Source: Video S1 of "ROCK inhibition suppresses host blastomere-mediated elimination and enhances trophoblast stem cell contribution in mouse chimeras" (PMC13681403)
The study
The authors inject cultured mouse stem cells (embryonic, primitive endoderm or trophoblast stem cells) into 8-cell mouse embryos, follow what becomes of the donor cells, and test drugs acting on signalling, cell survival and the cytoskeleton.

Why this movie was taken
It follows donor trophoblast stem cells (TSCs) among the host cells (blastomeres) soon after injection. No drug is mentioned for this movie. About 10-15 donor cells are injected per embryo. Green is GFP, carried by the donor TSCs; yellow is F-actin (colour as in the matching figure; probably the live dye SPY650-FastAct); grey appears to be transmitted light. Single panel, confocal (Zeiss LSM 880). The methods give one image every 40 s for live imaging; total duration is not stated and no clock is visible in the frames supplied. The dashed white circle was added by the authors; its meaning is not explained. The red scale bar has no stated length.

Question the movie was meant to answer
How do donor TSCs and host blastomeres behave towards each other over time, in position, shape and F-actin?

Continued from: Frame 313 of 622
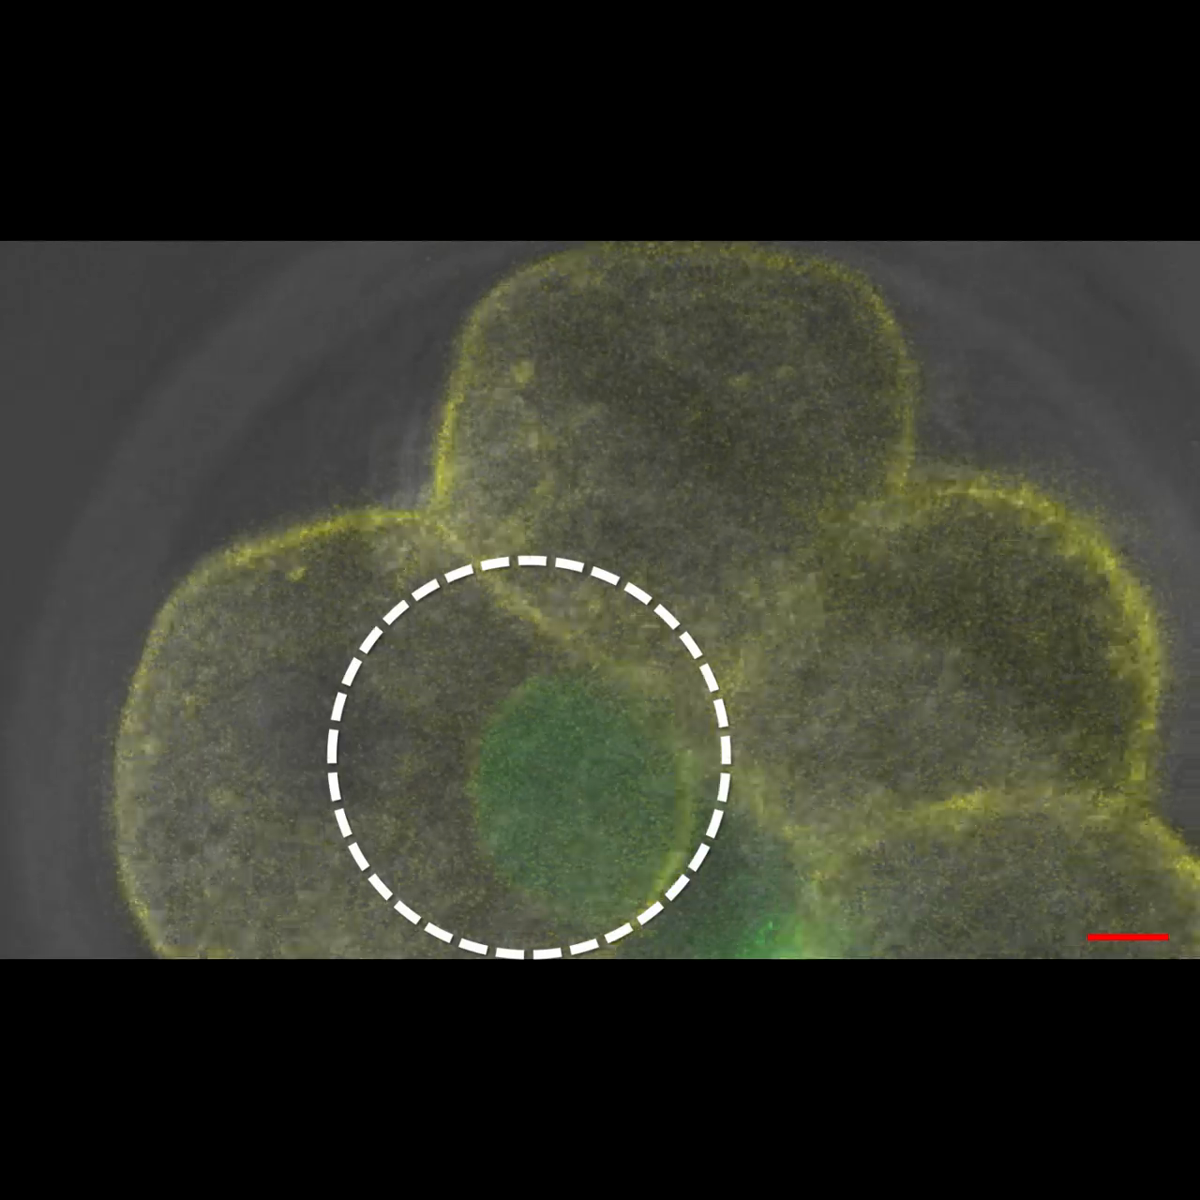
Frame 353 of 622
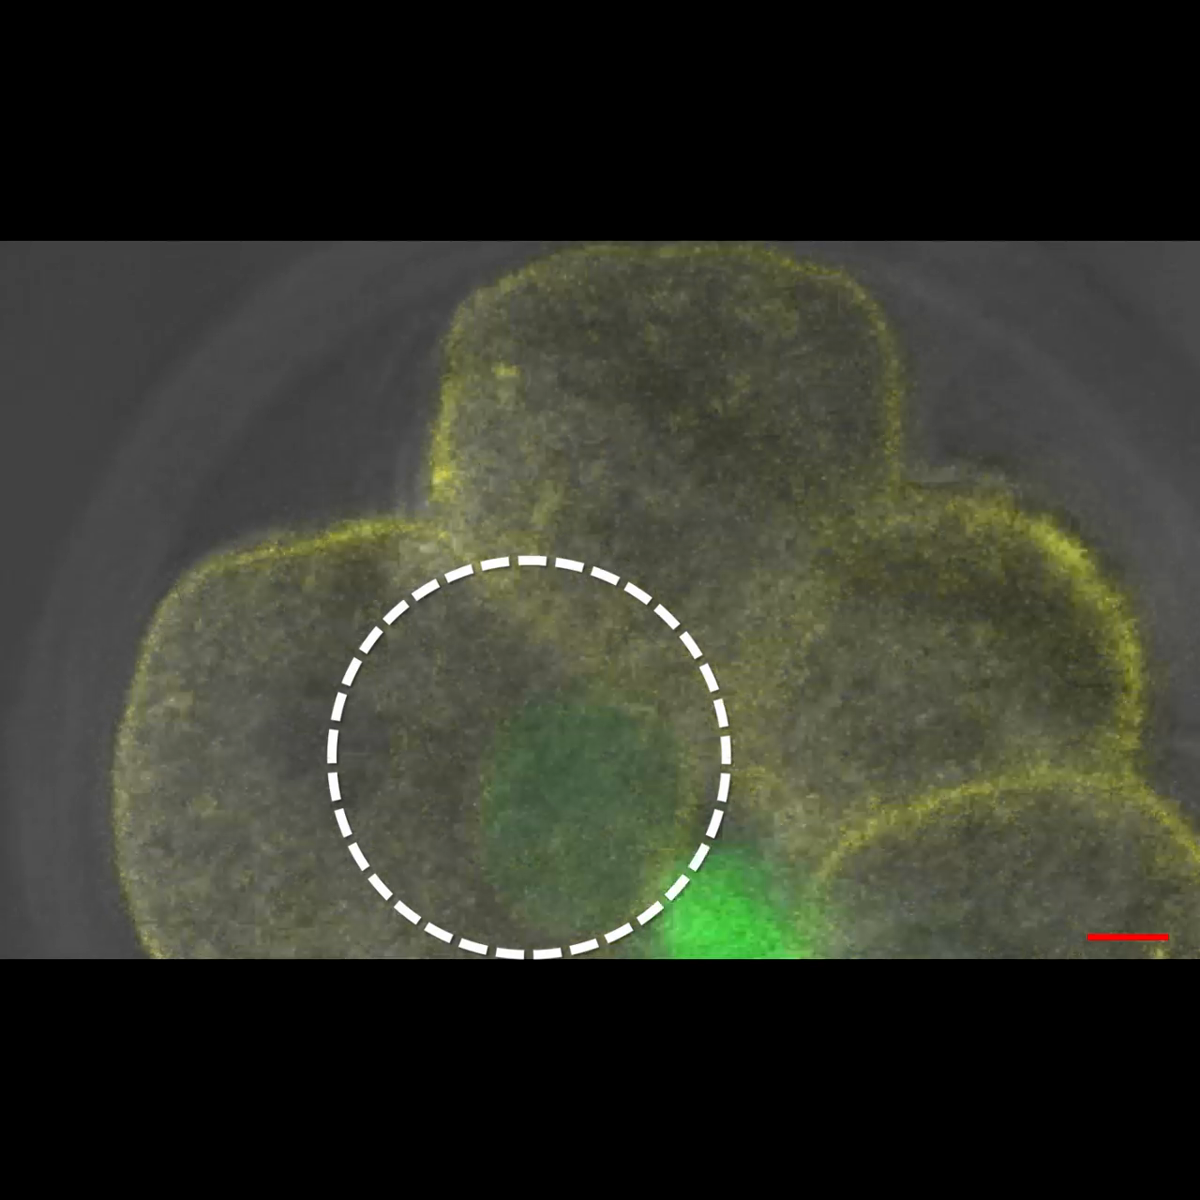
Two separate TSCs are now clear: one remains inside the host blastomere's outline, while a much brighter one occupies the gap just outside, wedged between that host and the lower blastomere. This settles that the gap GFP is not merely the enclosed donor's trailing part. The outer donor appears abruptly in the last step as a compact body, so it more likely came into the plane than crawled there; it may contact the host, but is not seen entering it.

The enclosed donor dims over two steps and its profile shrinks slightly, with no GFP spreading into the host. A section nearer its edge explains this best. Quenching in an acidifying vacuole, known from entosis elsewhere, remains possible but is unsupported here. The F-actin line along its gap side also fades, so that rim was not persistent at this level.

The lower blastomere's contact sharpens into a steeper arch, probably as its rounder midregion enters the section. The clefts persist, without clear compaction.

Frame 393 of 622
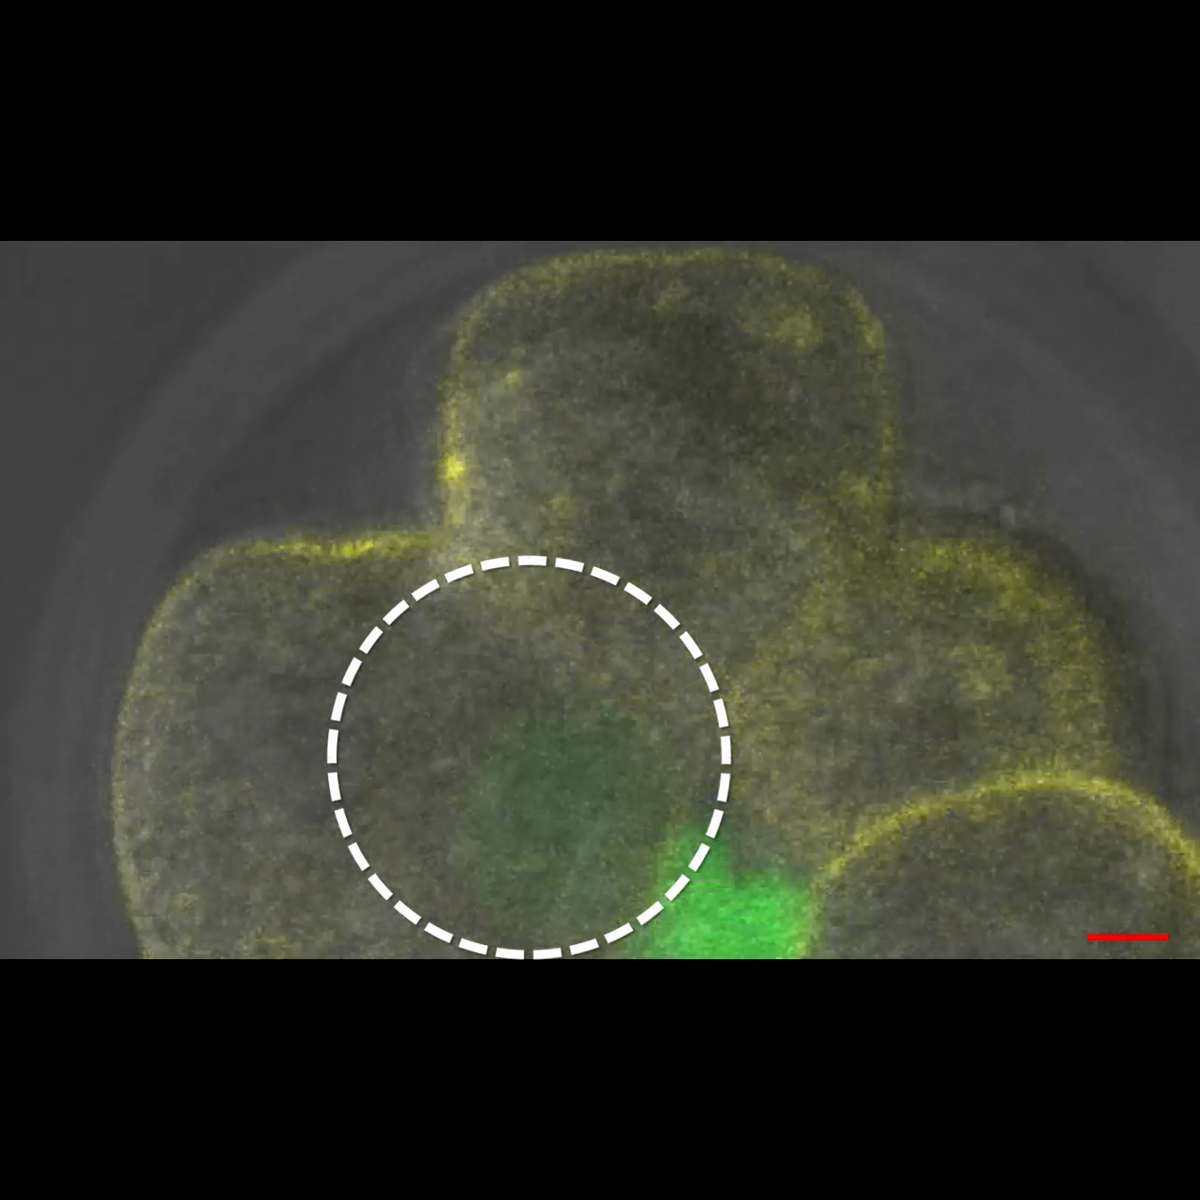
The outer TSC now fills the wedge between the enclosing host and the lower blastomere, and its outline follows theirs. It first broadens into a squared body against the lower cell's F-actin-rich cortex, then becomes irregular, with a short lobe along the host's edge toward the enclosed donor. The lobe could be a bleb or protrusion, or a part of the cell newly cut by the section; entry into the host is not shown.

Depth again explains much of this, because the hosts change too. The blastomere above the lower cell shrinks in profile as its sharp cortex gives way to a broad, patchy band, as expected if the section now grazes its surface, while the lower cell's cortex sharpens.

The enclosed TSC keeps its position and dims by less than a tenth, with a softer border. F-actin in the host's cytoplasm fades at least as much over the same steps, so gradual bleaching or a small depth change explains the donor's dimming without death or digestion, and no GFP spreads through the host. Clefts persist, without clear compaction.

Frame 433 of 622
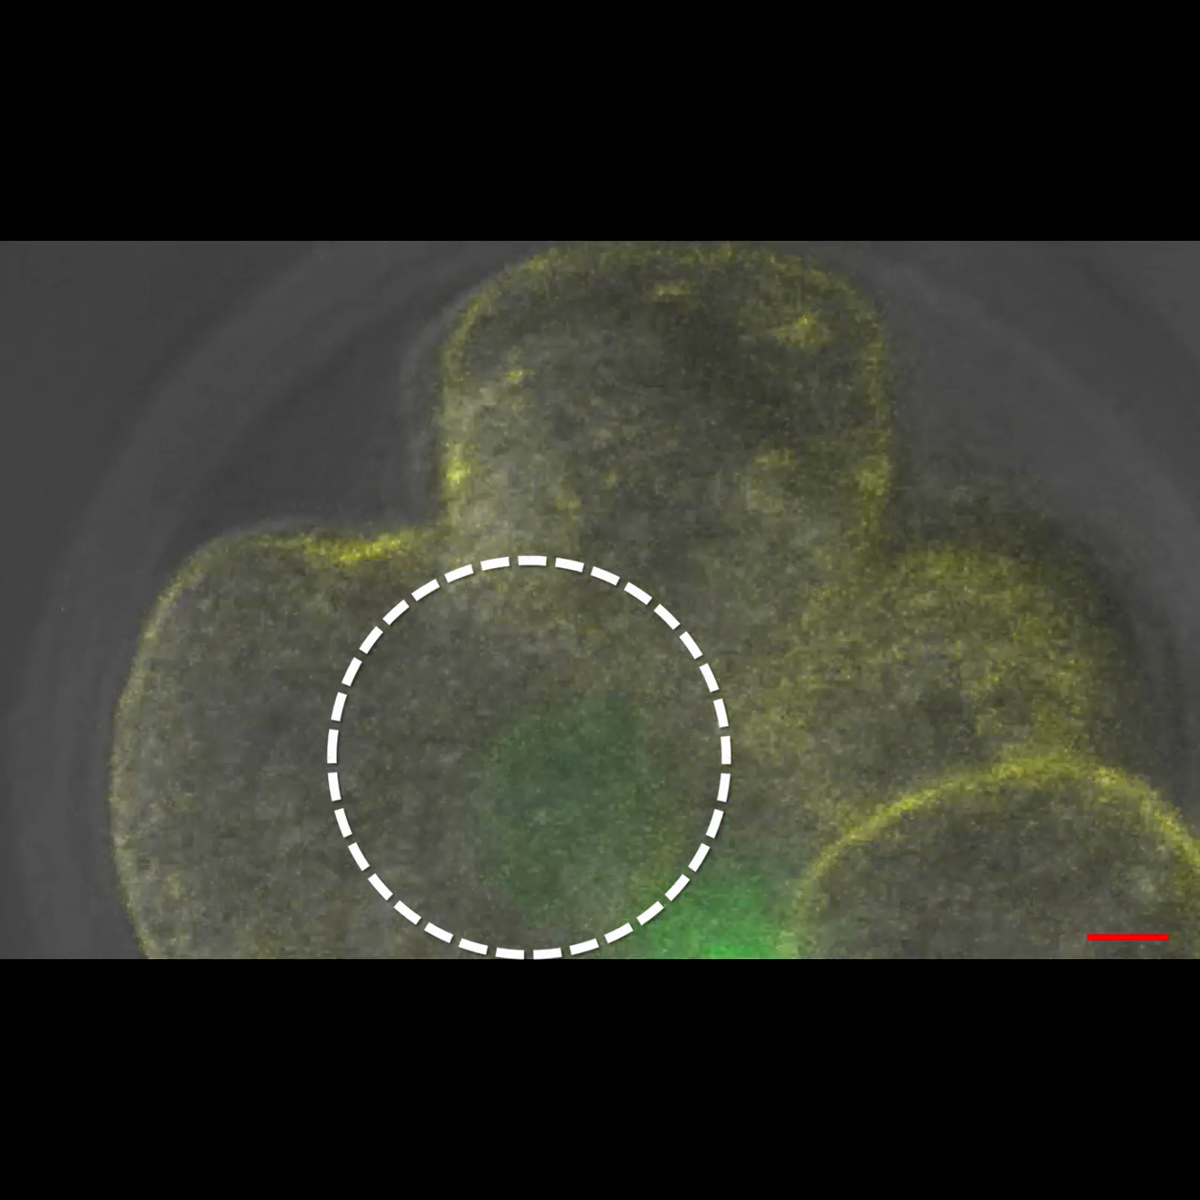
The enclosed TSC persists within the host's outline while the outer TSC largely drops out of view, so the two donors again change independently. In one abrupt step the outer cell loses its bright, squared body and its short lobe, leaving faint GFP in the wedge; a second step restores some of that signal. The section has probably moved toward its edge, although retraction cannot be excluded. The lobe therefore gives no evidence of continuing entry, and filling the wedge was true only at that level.

The enclosed donor stays dim but broad, becoming slightly more angular on its gap side, with no GFP spreading through the host. Its signal is nearly steady across the step in which the outer cell loses about two-thirds of its own, so the outer cell's loss is local and not a general fading.

The host profiles shift too: the blastomere above the lower cell shrinks further and its outer border blurs, as near a cell's cap, while the lower cell keeps its F-actin-rich arch. The blastomeres remain lobed with open clefts, so compaction is still not evident.

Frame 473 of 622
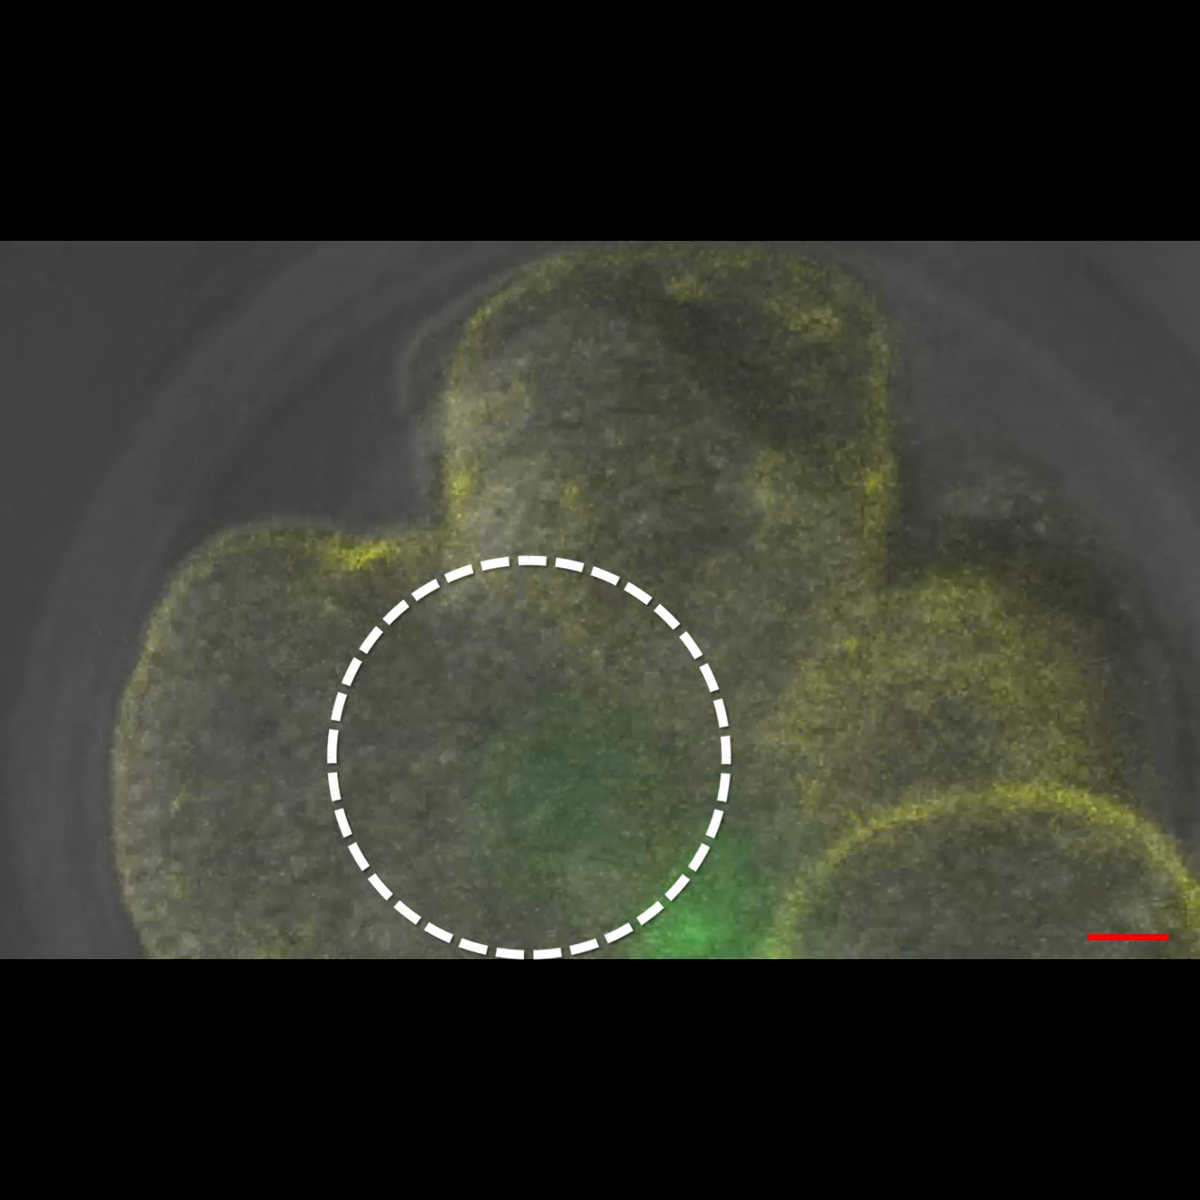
The outer TSC proves still present beside the enclosing host. After a still phase it returns abruptly as a bright, squared body filling the wedge, then dims and shrinks again in a second step. Recovering nearly the same shape argues against death or lasting withdrawal, and favours repeated passage through the optical plane over repeated crawling. At no point does its GFP visibly join that of the enclosed TSC, so there is no evidence that a second donor is entering.

The enclosed TSC keeps its position through both steps but ends dimmer, with a more diffuse edge and without the angular corner noted before, which was therefore not a stable shape change. It neither leaves the host nor spills GFP into it.

The blastomeres also shift in profile: the lower cell's F-actin-rich arch becomes broader and flatter, while the cell above it shrinks further. F-actin remains enriched in the cleft between the enclosing host and the middle blastomere, possibly marking their contact edge, but the cleft stays open without evident compaction.

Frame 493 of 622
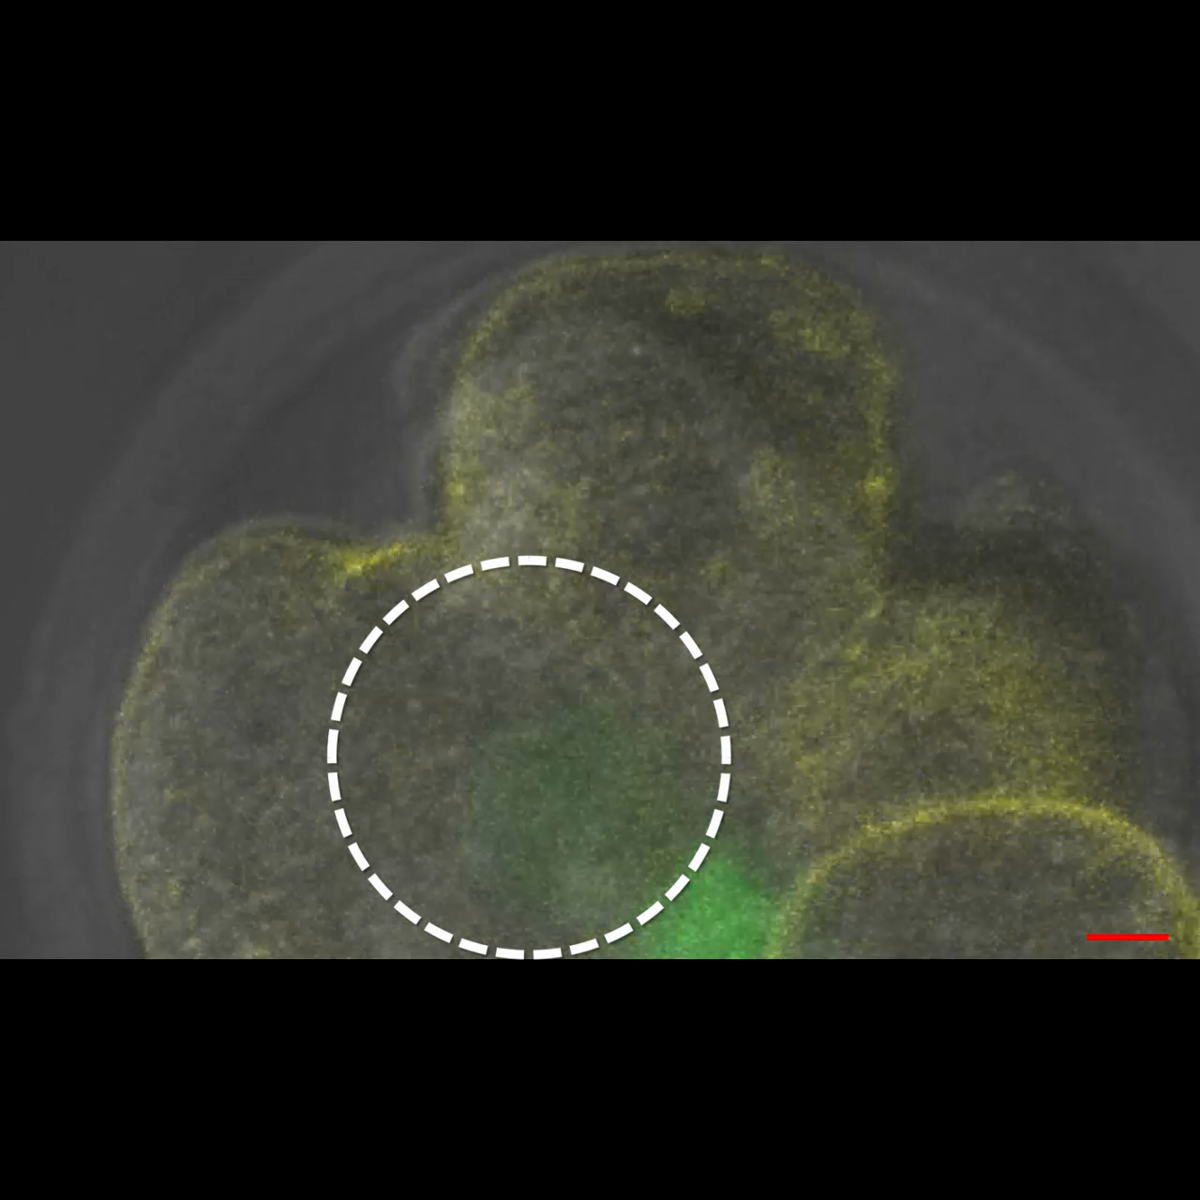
The two donor TSCs keep their separate positions, one within the enclosing host's outline and one in the wedge outside it. Nothing visibly moves for most of the interval. Then the outer TSC returns in one late step as a brighter, broader body with a clear edge, again filling the space up to the lower blastomere's F-actin-rich cortex. This is another reappearance at the same site, which fits a resident cell passing in and out of the optical plane better than a new arrival, although a small real expansion cannot be excluded.

The enclosed TSC barely responds: it stays dim, with a slightly more defined border away from the wedge. A darker strip still separates its GFP from the outer donor's, so neither joining nor a second entry is shown.

The lower cell's arch sits slightly lower, and F-actin in the blastomere above looks streakier, partly from image smoothing, so no cortical remodelling can be inferred. F-actin persists at the open cleft beside the middle blastomere, without clear compaction.

